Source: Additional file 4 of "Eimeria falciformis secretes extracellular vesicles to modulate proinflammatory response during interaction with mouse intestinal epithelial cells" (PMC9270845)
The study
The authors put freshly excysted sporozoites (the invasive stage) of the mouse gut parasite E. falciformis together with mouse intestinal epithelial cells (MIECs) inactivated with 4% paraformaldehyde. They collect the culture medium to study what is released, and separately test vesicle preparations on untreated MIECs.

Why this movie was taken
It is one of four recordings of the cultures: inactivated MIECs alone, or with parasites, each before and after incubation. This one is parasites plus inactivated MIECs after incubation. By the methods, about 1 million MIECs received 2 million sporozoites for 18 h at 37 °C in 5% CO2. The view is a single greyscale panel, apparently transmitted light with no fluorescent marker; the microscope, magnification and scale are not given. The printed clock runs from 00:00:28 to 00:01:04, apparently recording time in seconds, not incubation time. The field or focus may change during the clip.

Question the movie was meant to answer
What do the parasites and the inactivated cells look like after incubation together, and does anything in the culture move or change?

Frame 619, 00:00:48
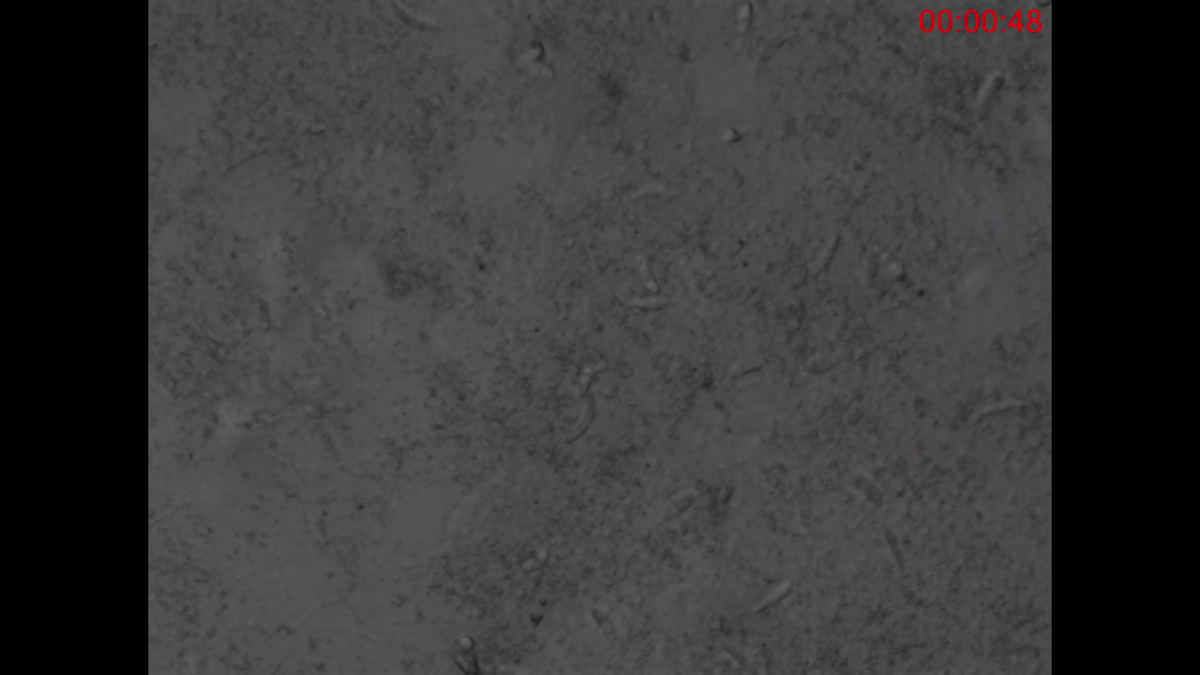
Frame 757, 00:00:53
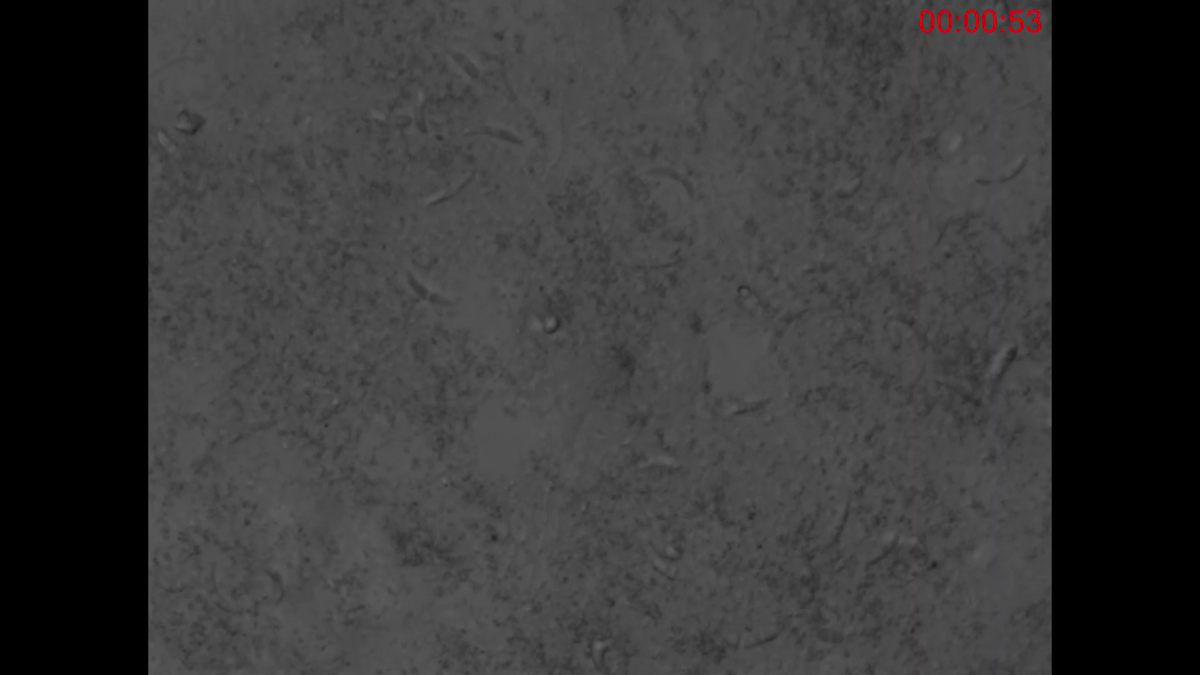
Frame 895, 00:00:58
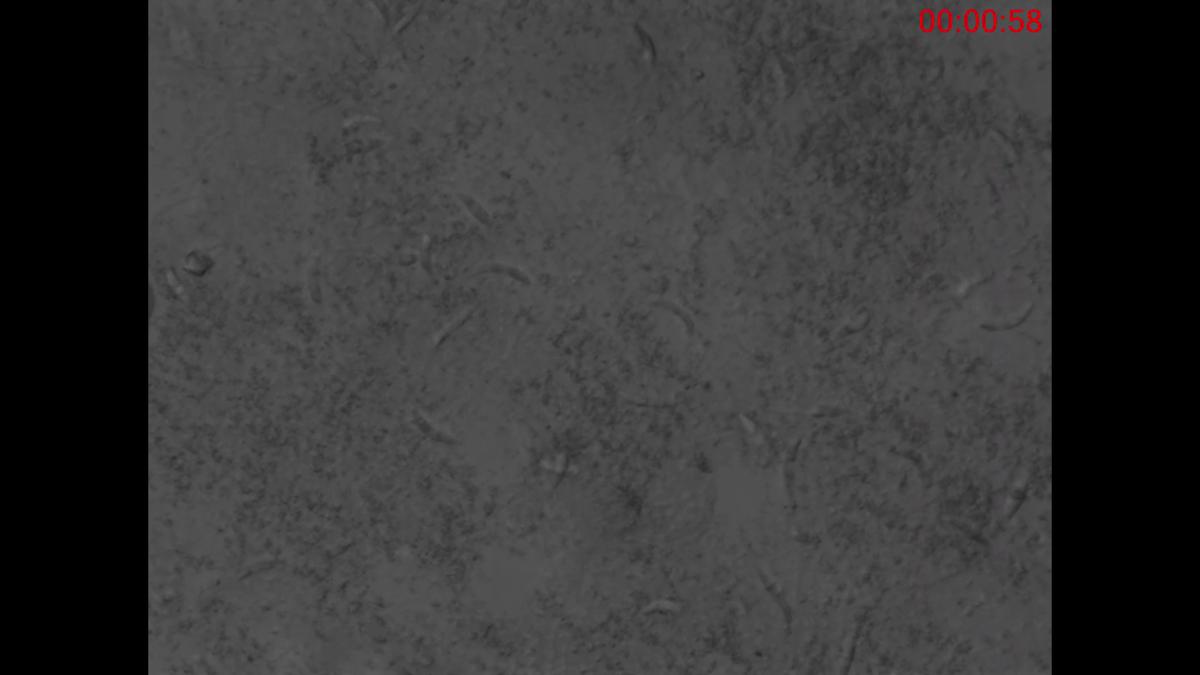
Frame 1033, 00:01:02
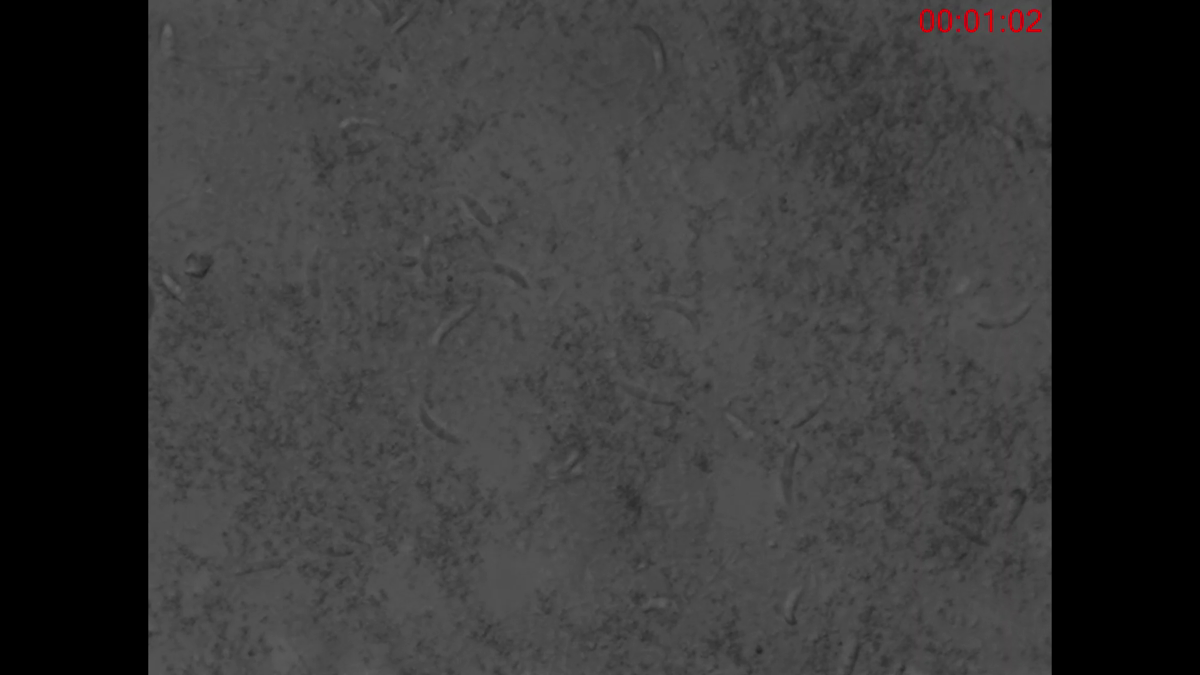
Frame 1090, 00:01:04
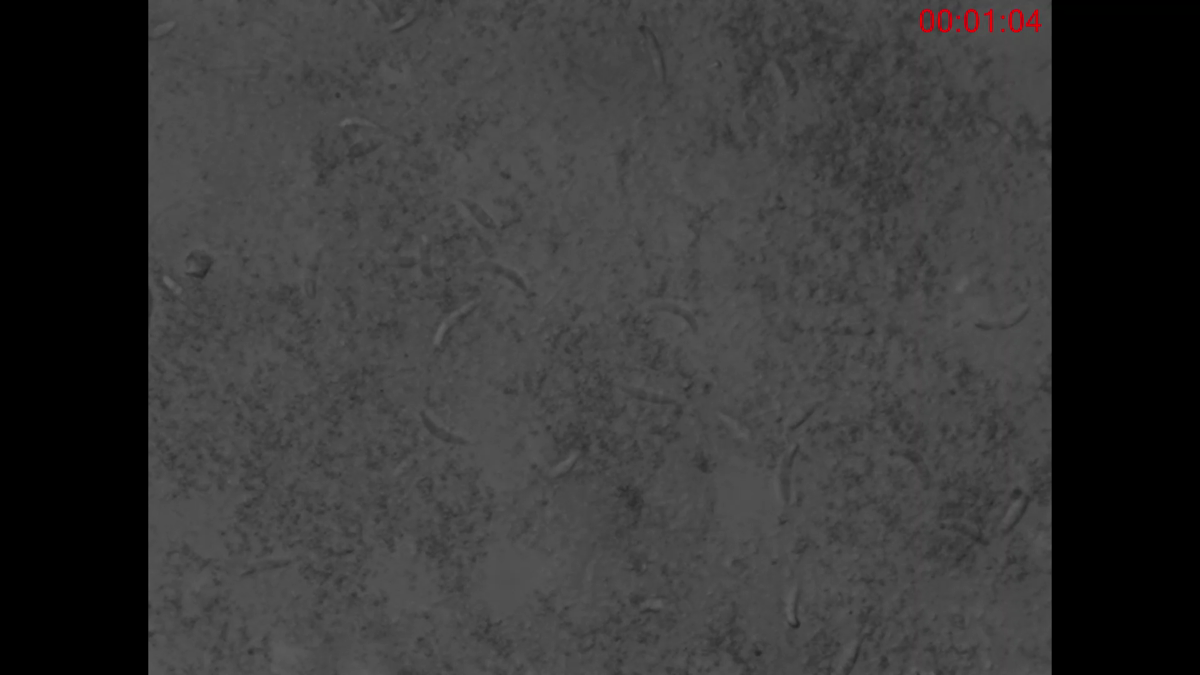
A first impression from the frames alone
A sporozoite-like rod makes a short curved glide after 18 h, then stops and pivots. Seen: with the patch outline held still, the rod lies nearly level at frame 809, curves by 841, is steep and displaced by about 872-895, then passes through vertical to the opposite slant by about 934 and comes to rest. Earlier notes put the travel at about one body length for the leading end and more than half for the trailing end. A passive rocker would turn about a fixed point, and a current would shift neighbours too. Known: apicomplexan gliding uses an actin-myosin motor and secreted adhesins, and circular gliding is described in Toxoplasma. Inference: at least some parasites keep a working motor, and probably some adhesin release, late in the collection period, so the medium may contain active secretion as well as leakage from dying cells.

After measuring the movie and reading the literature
One gut parasite crawls in an old culture
In a culture said to be 18 hours old, one crescent-shaped parasite bends its front end, slides forward most of a body length in about 1.5 seconds, then swings its tail while the front stays nearly in place; three nearby rods did not move.

No motor inhibitor, killed-parasite control, viability dye or secretion measurement accompanies this movie, so what drives the motion, and anything about the collected medium, is untested. What follows rests on one glide, in 1 of 4 rods measured.

The first reader saw a slender rod make a short curved glide and then pivot. The pixels agree, except about when it rests. The stage is still from frame 789 and the recording runs at about 30 frames per second. The rod lies level until about frame 820. Its right end bends downward, and between frames 851 and 897, about 1.5 s, the whole body slides forward: about 58 px at the front, 40 px at the rear and 48 px on average, for a body 58-70 px long. Three neighbouring rods moved about 1 px or less.

The rear end first follows the earlier line of the body closely, within 1.3 px up to frame 881. It then departs from that line by about 10 px, while staying within 2.5 px of the line at frame 871, and the mid-body cuts inside the curve by up to 6.4 px. So the track following is approximate. The apparent length also changes, nearby granules drift, and one debris clump moved, though against the rod's downward path.

From about frame 897 the front is nearly fixed and the rear swings through the vertical. The rod turns until about 955, then partly back, shortening and brightening, probably tipping out of focus. This phase could be partly passive. At least two other crescents flex or tip without gliding.

None of three other movies shows a comparable glide. The two parasite-free clips are almost motionless; the crowded parasite clip before incubation showed only flexing or shifting at three spots.

The best reading, about 80% likely, is ordinary gliding by one living sporozoite. Eimeria gliding and its block by cytochalasin D are known, and comparable gliding modes are described for Toxoplasma (abstract). The source passages I read do not describe motility in this culture; Figs 2-6 and one uncaptioned graphic were not opened. What is new is only this single late event, if the stated 18 h is right.

It does not show how many parasites are alive or what they secrete. The granular layer keeps changing, unlike the parasite-free clips, and the sporozoite photograph includes small rod-shaped bodies; whether bacteria are present is unresolved. Counting moving parasites on a fixed stage, with cytochalasin D and killed controls, is the needed test.

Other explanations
1) Stage drift or focus artefact: about 1%. Static windows are still, though tilt may inflate end displacement.
2) Passive carriage by a local current: about 6%. The 3 neighbouring rods do not move, but they may be stuck down, and granules drift locally.
3) Pushing by jostling granules or possible bacteria: about 7%. The granule layer changes (correlation 0.53-0.83 after 1 s against 0.99 in parasite-free clips) and Fig. 1a shows small rod-shaped bodies beside the sporozoite. Front-first, axial motion argues against it.
4) Passive rocking about one attached end for the whole event: about 1%, since both ends move at 851-897. For the later pivot and tilt alone it remains possible, about 30%.
5) Active flexing without true gliding: about 5%. It does not easily give about 48 px of mean axial travel.

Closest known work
Nearest opened: PMC10081493 (by keyword), E. tenella. It states that cytochalasin D pre-treatment is well reported to block Eimeria gliding and invasion, and keeps free sporozoites in DMEM for up to 5 h. Same: Eimeria sporozoites glide. Differs: species; no late glide in the passages read. What is left as new is one filmed event in E. falciformis at a stated 18 h on fixed cells.
PMC10460027 (opened by keyword): E. tenella then T. gondii on macrophages; Toxoplasma helical gliding, no late Eimeria gliding in the passages read.
PMC11631758 (abstract only): Toxoplasma gliding modes including circular, patch and pendulum, which the glide and swing resemble.
PMC3906025 (abstract only): Toxoplasma twirling, circular and helical gliding.
PMC3406075 (abstract only): Plasmodium TRAP shedding is needed for gliding; a general link, not measured here.
Ten searches found no report of this exact case; older and closed literature was out of reach.

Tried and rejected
Automatic background-subtraction tracking: jumped between old and new positions, not used. Stage drift: rejected. Shared current: 3 neighbouring rods still, but granules drift, so lowered rather than excluded. Strict track following along the frame-851 line: not upheld after 881. A matching glide in the before-incubation clip: none in 3 spots. Physical speed: no scale. Bacterial nature of the granules: not established.

